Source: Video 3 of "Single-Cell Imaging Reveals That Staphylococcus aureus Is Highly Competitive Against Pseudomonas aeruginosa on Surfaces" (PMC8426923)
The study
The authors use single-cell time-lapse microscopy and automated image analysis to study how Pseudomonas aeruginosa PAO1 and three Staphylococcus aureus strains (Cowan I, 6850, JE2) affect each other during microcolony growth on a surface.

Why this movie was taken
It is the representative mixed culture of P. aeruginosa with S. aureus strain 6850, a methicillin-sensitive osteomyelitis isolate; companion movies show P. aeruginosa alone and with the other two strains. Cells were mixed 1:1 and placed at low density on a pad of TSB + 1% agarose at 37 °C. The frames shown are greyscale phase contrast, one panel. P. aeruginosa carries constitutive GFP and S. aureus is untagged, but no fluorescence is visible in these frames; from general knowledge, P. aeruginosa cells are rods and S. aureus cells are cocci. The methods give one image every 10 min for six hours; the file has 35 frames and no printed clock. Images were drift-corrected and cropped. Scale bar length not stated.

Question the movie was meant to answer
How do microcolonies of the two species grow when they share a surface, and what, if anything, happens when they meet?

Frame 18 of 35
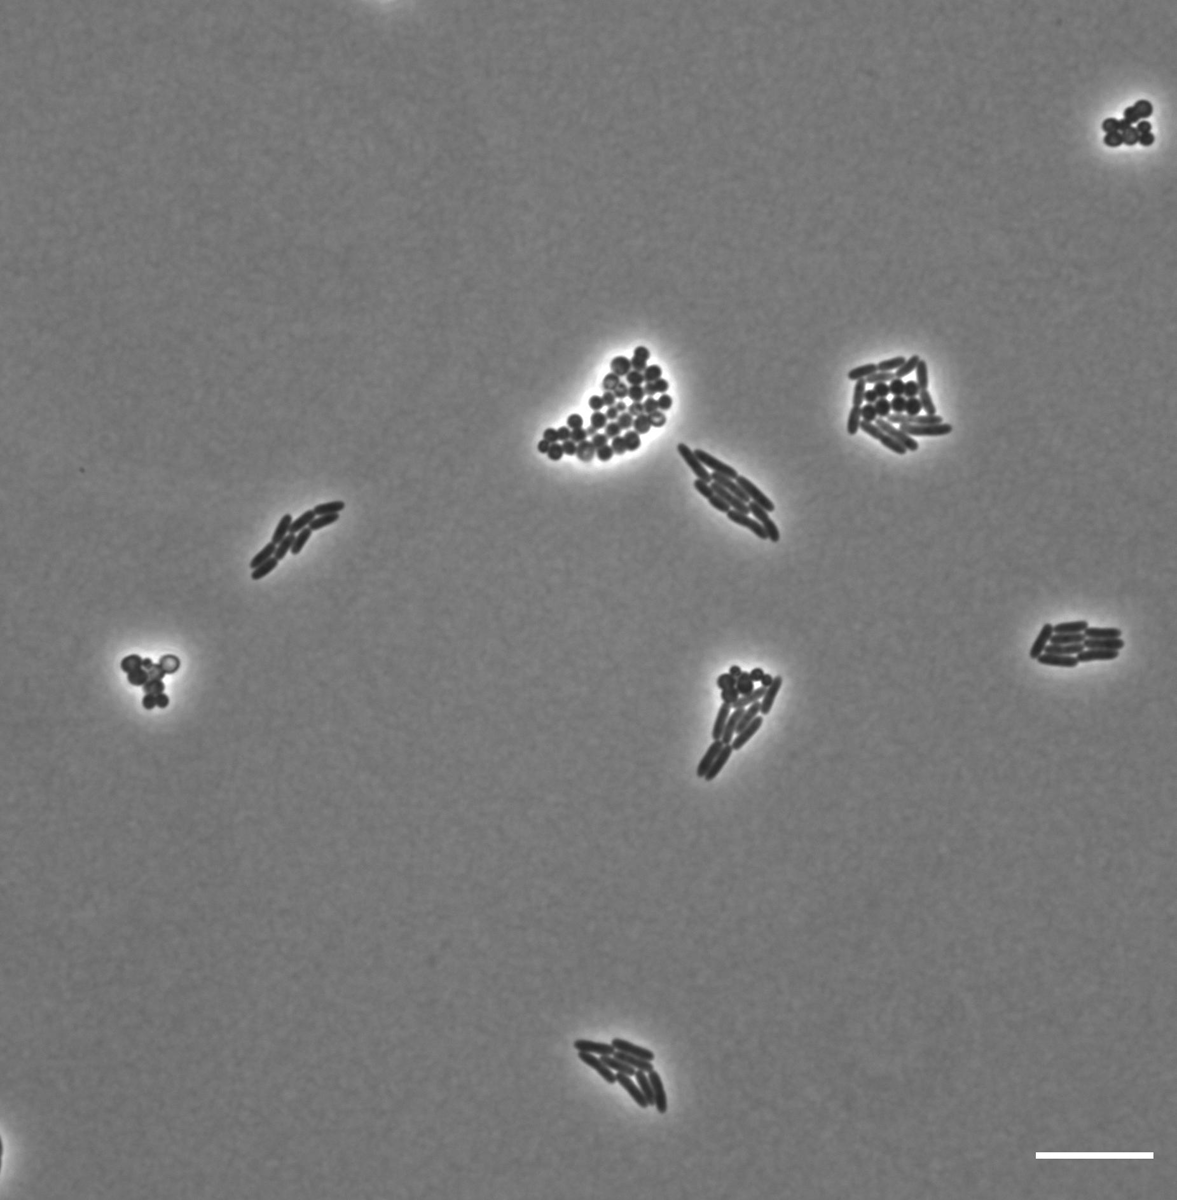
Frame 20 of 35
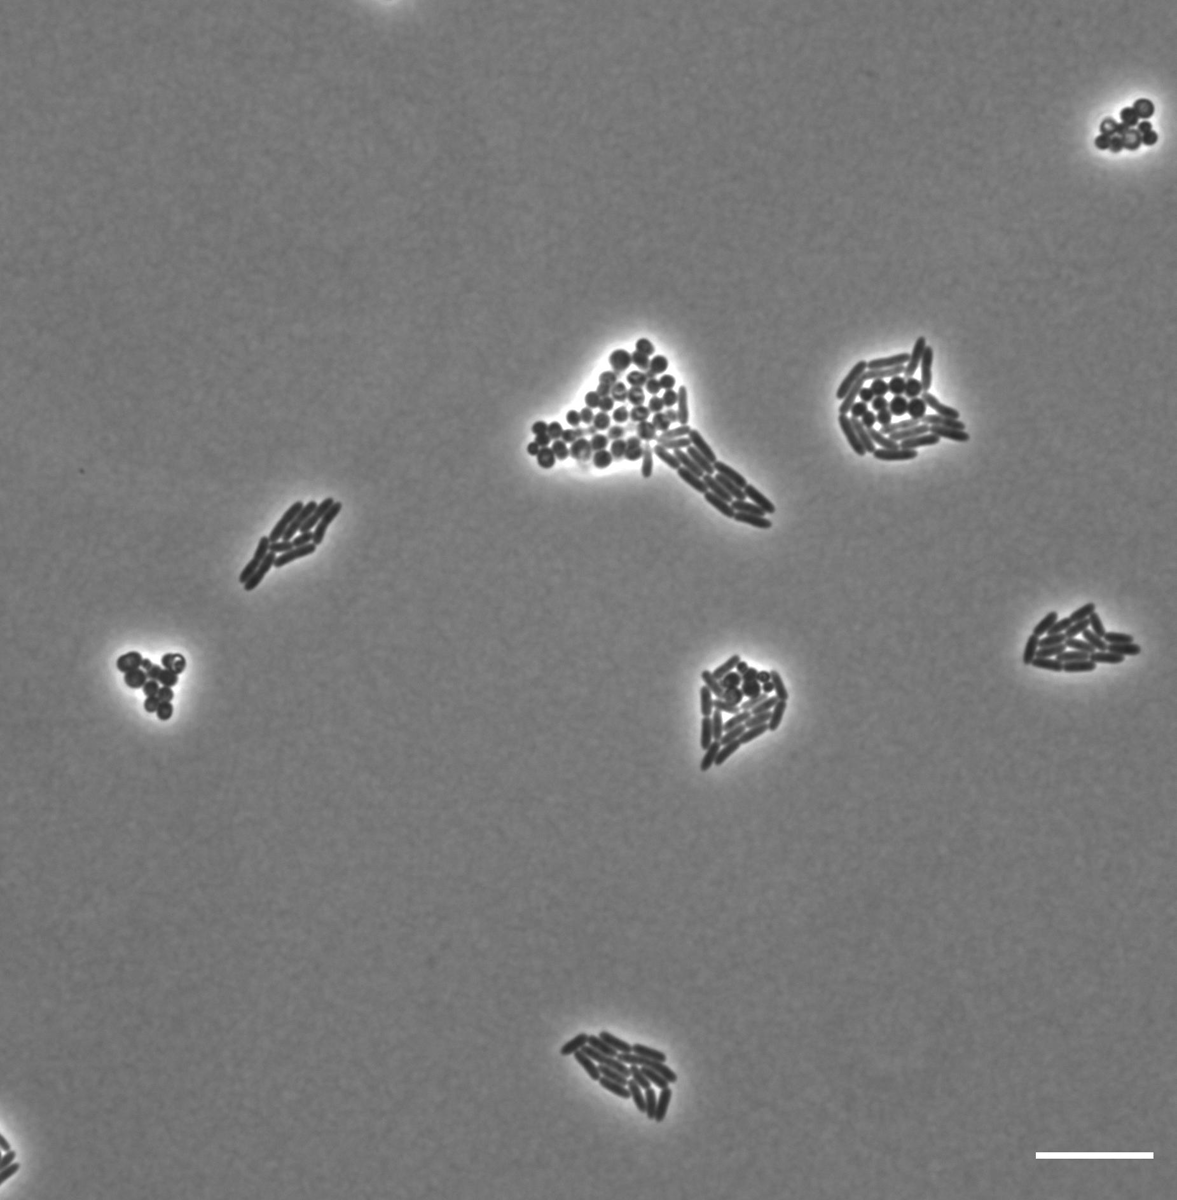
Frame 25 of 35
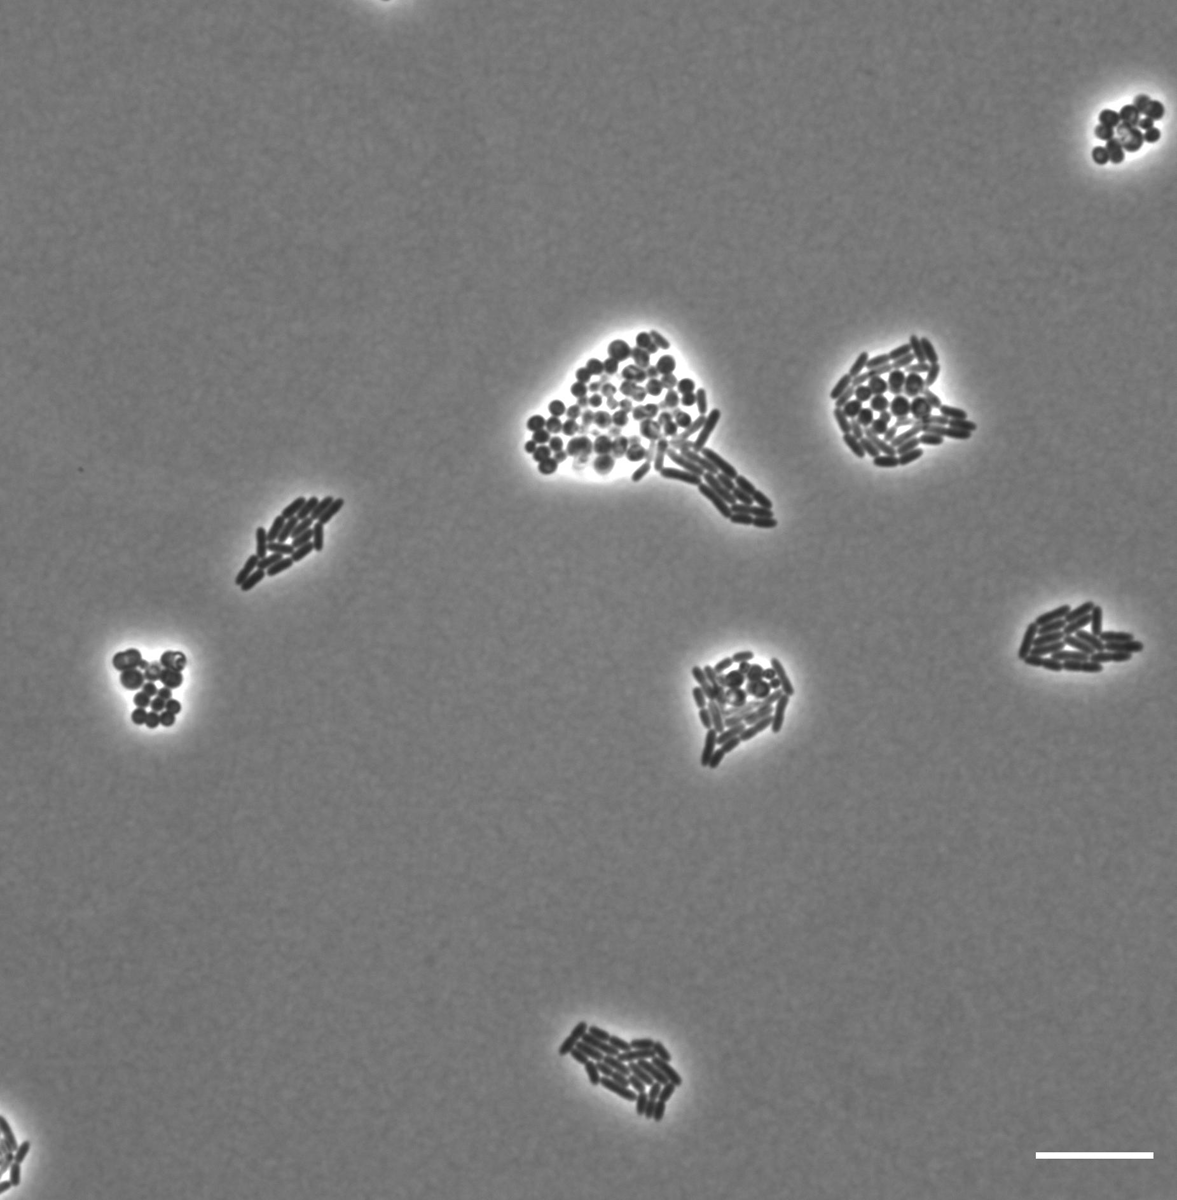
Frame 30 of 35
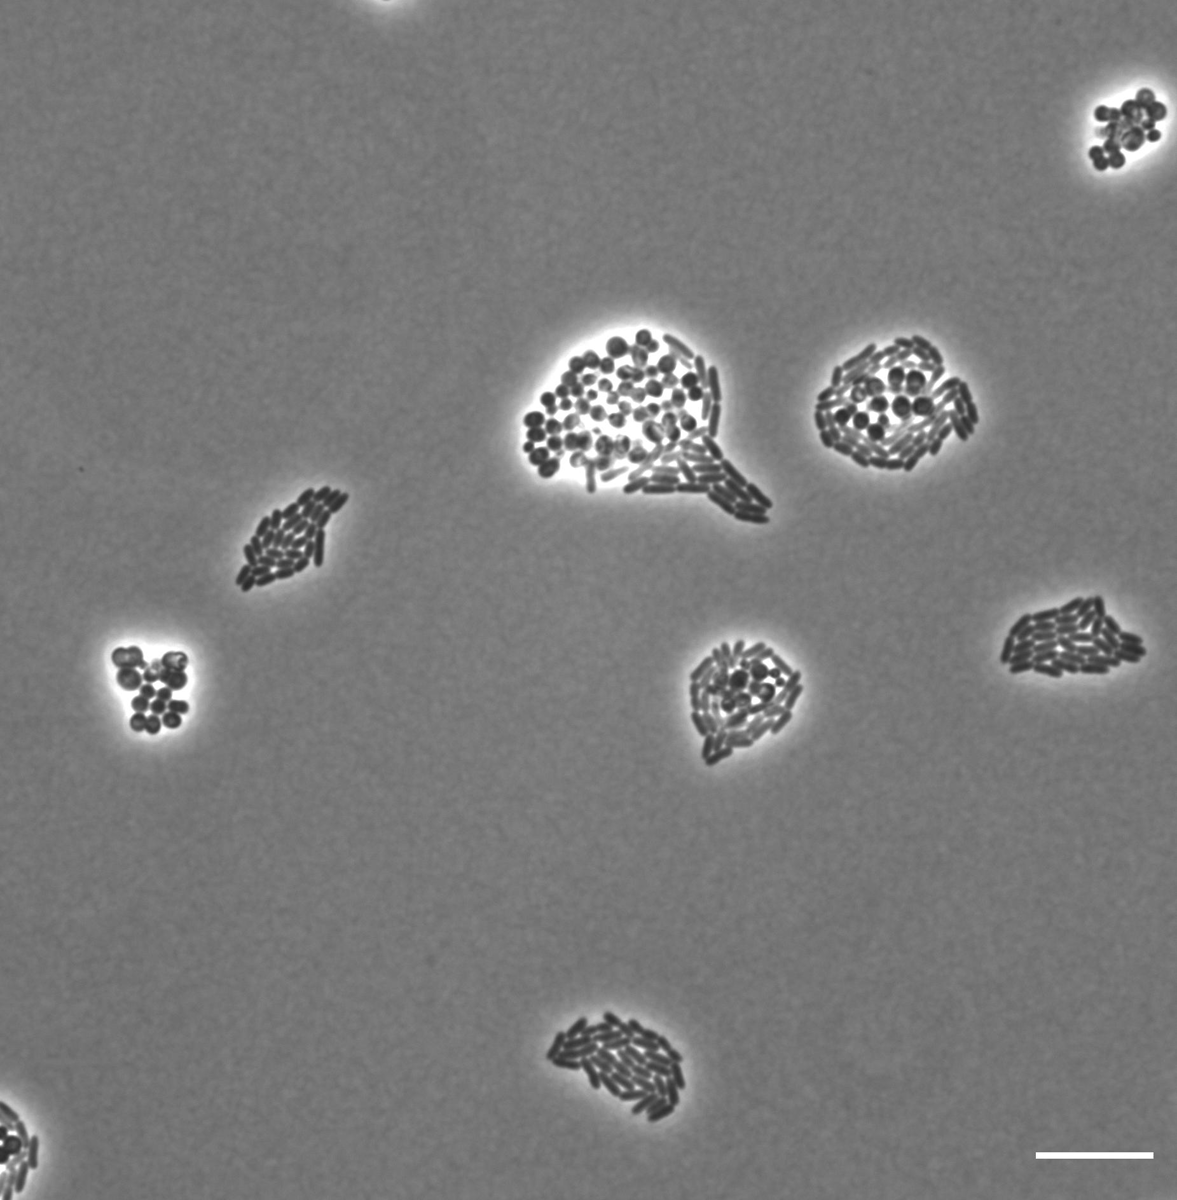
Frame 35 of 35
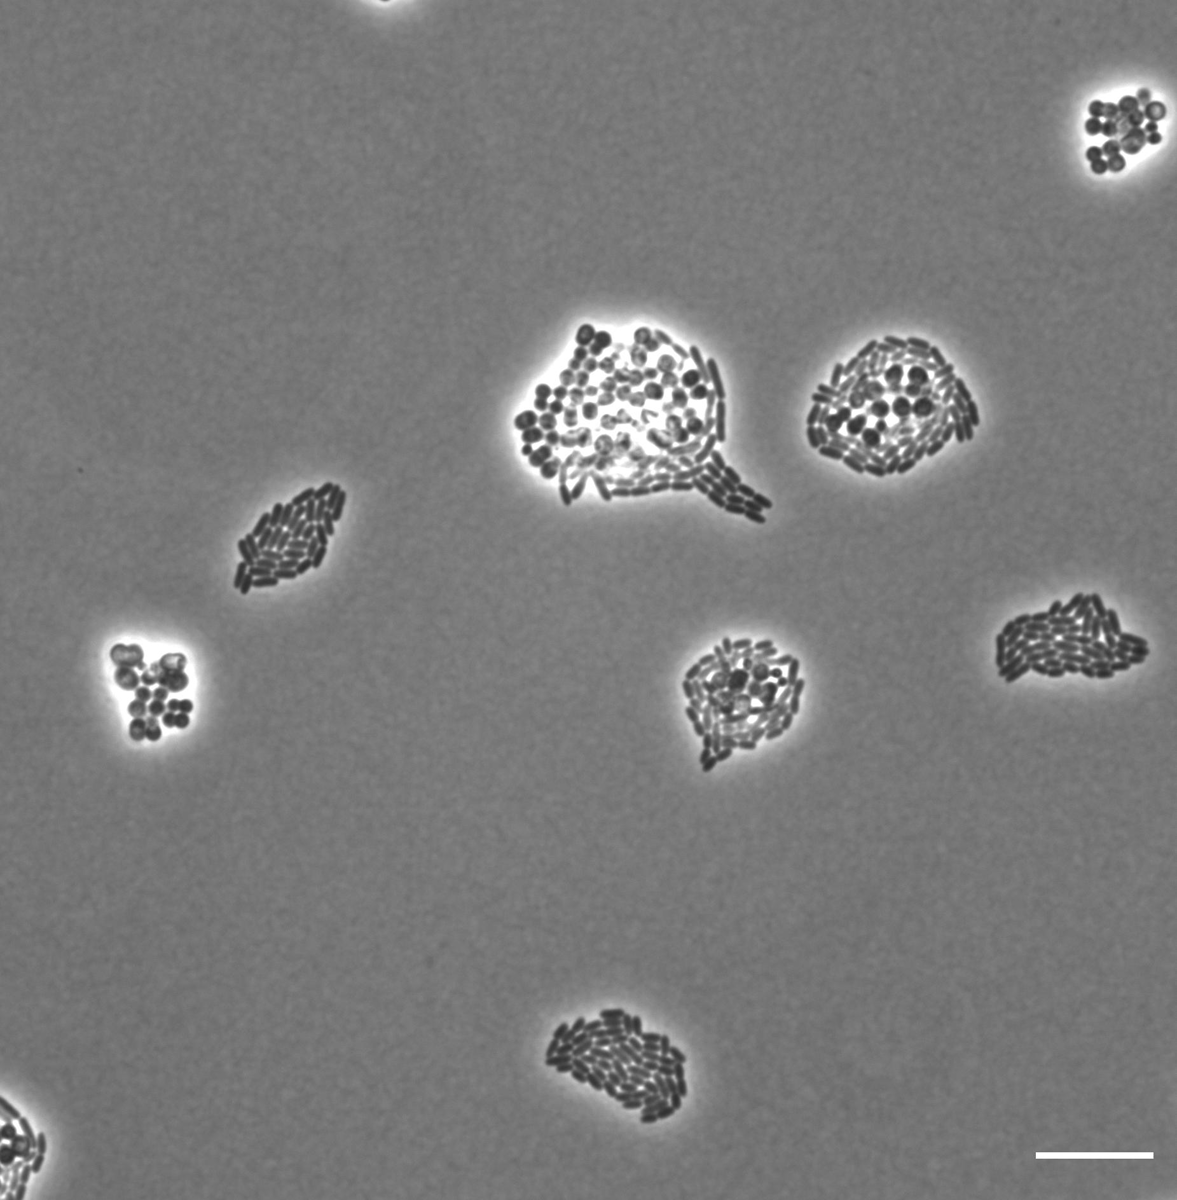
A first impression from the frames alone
Wrappers round up and close around cocci after P. aeruginosa growth has braked. Frames: after frame 20 the isolated rod colonies nearly stop expanding, yet the projecting rods of the first wrapper fold inward, its notch closes by about frame 33, and the gap behind the second clump disappears as that aggregate becomes rounder. Isolated rod colonies keep elongated, irregular outlines. Inference: growth pressure alone should lose its drive at the brake, so closure may be relaxation of an adhesive or capillary aggregate, like one liquid phase engulfing another, or active rearrangement by pili. Low residual growth remains possible, especially during the partial recovery after frame 25.

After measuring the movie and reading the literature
Ring of rods closes as rods keep growing
In this one movie, both shells of rods around trapped cocci become more compact late on, but mostly when growth picks up again after a pause, and one isolated rod colony folds an arm in the same way at the same time, so growth with bending is the simplest account, though its cause was not tested.

What could not be tested comes first: no growth arrest, pilus or adhesin mutant, or inert-bead control exists in these movies, so the cause of closure is inferred from timing and comparison only.

The reader noticed that two shells of P. aeruginosa rods around trapped S. aureus become rounder and close their gaps after growth had seemed to stop, and proposed adhesion, surface tension or pili.

The closing is real in 2 of 2 wrappers. In wrapper 1 the right-hand notch disappears by frame 33; in wrapper 2 rods span the top by frame 28. The unfilled fraction of the convex hull falls from 0.157 to 0.056 and from 0.158 (frame 24) to 0.089.

The premise fails. Growth slows roughly seven- to twelvefold at frame 20, but in the wrappers it then about doubles or more from frame 24 to 30, and they gain two thirds in area by the end. The authors' cell counts also rise. Over the pause, frames 20-24, wrapper 1 makes only 7% of its closure and wrapper 2 is flat from frame 21. By frame 30 wrapper 1 has made 81% of its growth and 74% of its closure.

The most useful comparison is one isolated rod colony of three in the same field. Its arm holds at 85-106 degrees until frame 27 and then swings to 145 by frame 30, while wrapper 1's arm swings from 20 to 84 degrees. Thus folding of this kind does not need cocci. Wrapper 2's tail did not turn. In the rod-only movie 2 of 5 colonies clearly compact. Buckling and rearrangement driven by elongation are described for rod microcolonies (PMC5856753); that they act here is inference.

Some measurements go the other way. Wrapper 1 closes a little inside the pause, between frames 23 and 24, and again at slow growth after frame 30. It also moves more than isolated colonies at the end (1.98 against 0.69-1.04 px). One of three isolated colonies grew without compacting, and both wrappers end rounder than all three. Wrappers were already nearly isodiametric at frame 20, so geometry may suffice, but a small adhesive part cannot be excluded.

The paper reports the ring-like wrapping and cites this movie, without measuring closure in the parts I opened; Figs 2 and 5 and some supplementary panels stayed unopened. Growth around S. aureus by a pilA mutant is also in print (PMC11389416). What is new is only a time course for two aggregates, and I rate it ordinary.

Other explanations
(1) Adhesive or capillary relaxation: about 10% as main cause, and a minor contribution is not excluded. For: items a, b and e under 'against my reading'. Against: wrapper 2 is flat in f21-24 and wrapper 1's net change over f20-24 is only 0.006. (2) Pilus-driven rearrangement: about 5%. No rod was seen to leave its group in the crops viewed, but 10-min sampling cannot exclude short pulls. (3) A shared mechanical disturbance near f27-28, since two arms turn in the same interval: about 5%. Against: motion rises from f25 and lasts to f30, and the empty region shows no jump (0.37 px). (4) Outline artefact: excluded as the whole cause, as notch loss and arm turn are plain in raw crops; it does affect single values such as wrapper 2 at f20. About 5% remains for causes not listed.

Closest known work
Nearest: PMC8426923 (source, opened): same movie, same rings; closure is not measured. PMC11389416 (opened, passages): P. aeruginosa surrounds and invades S. aureus with type IV pili under agarose, while the amotile pilA mutant grows around the colonies; so wrapping without pili is in print. It does not, in the passages read, follow notch closure. PMC5856753 (opened, passages): polar adhesion plus elongation gives buckling and daughter rearrangement that set microcolony shape in E. coli, with the adhesion asymmetry also found in P. aeruginosa; single species. PMC6910820 (opened, passages): single rods leave rafts and surround S. aureus. PMC11445780 (opened; wrapping words gave no match). PMC6222129 and PMC4208374: abstracts only. Left as new: only the time course of closure against growth in two aggregates.

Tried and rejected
Dark-threshold outlines broke up the wrappers after f25 and two isolated ROIs were misplaced; replaced. Whole-field area in Movie 1 was swamped by background. Movie 4's small colonies segmented poorly. Wrapper 2's tail gave no turn. Withdrawn on recheck: that wrapper 2 became less compact in the pause, and that four of five Movie 1 colonies compact.

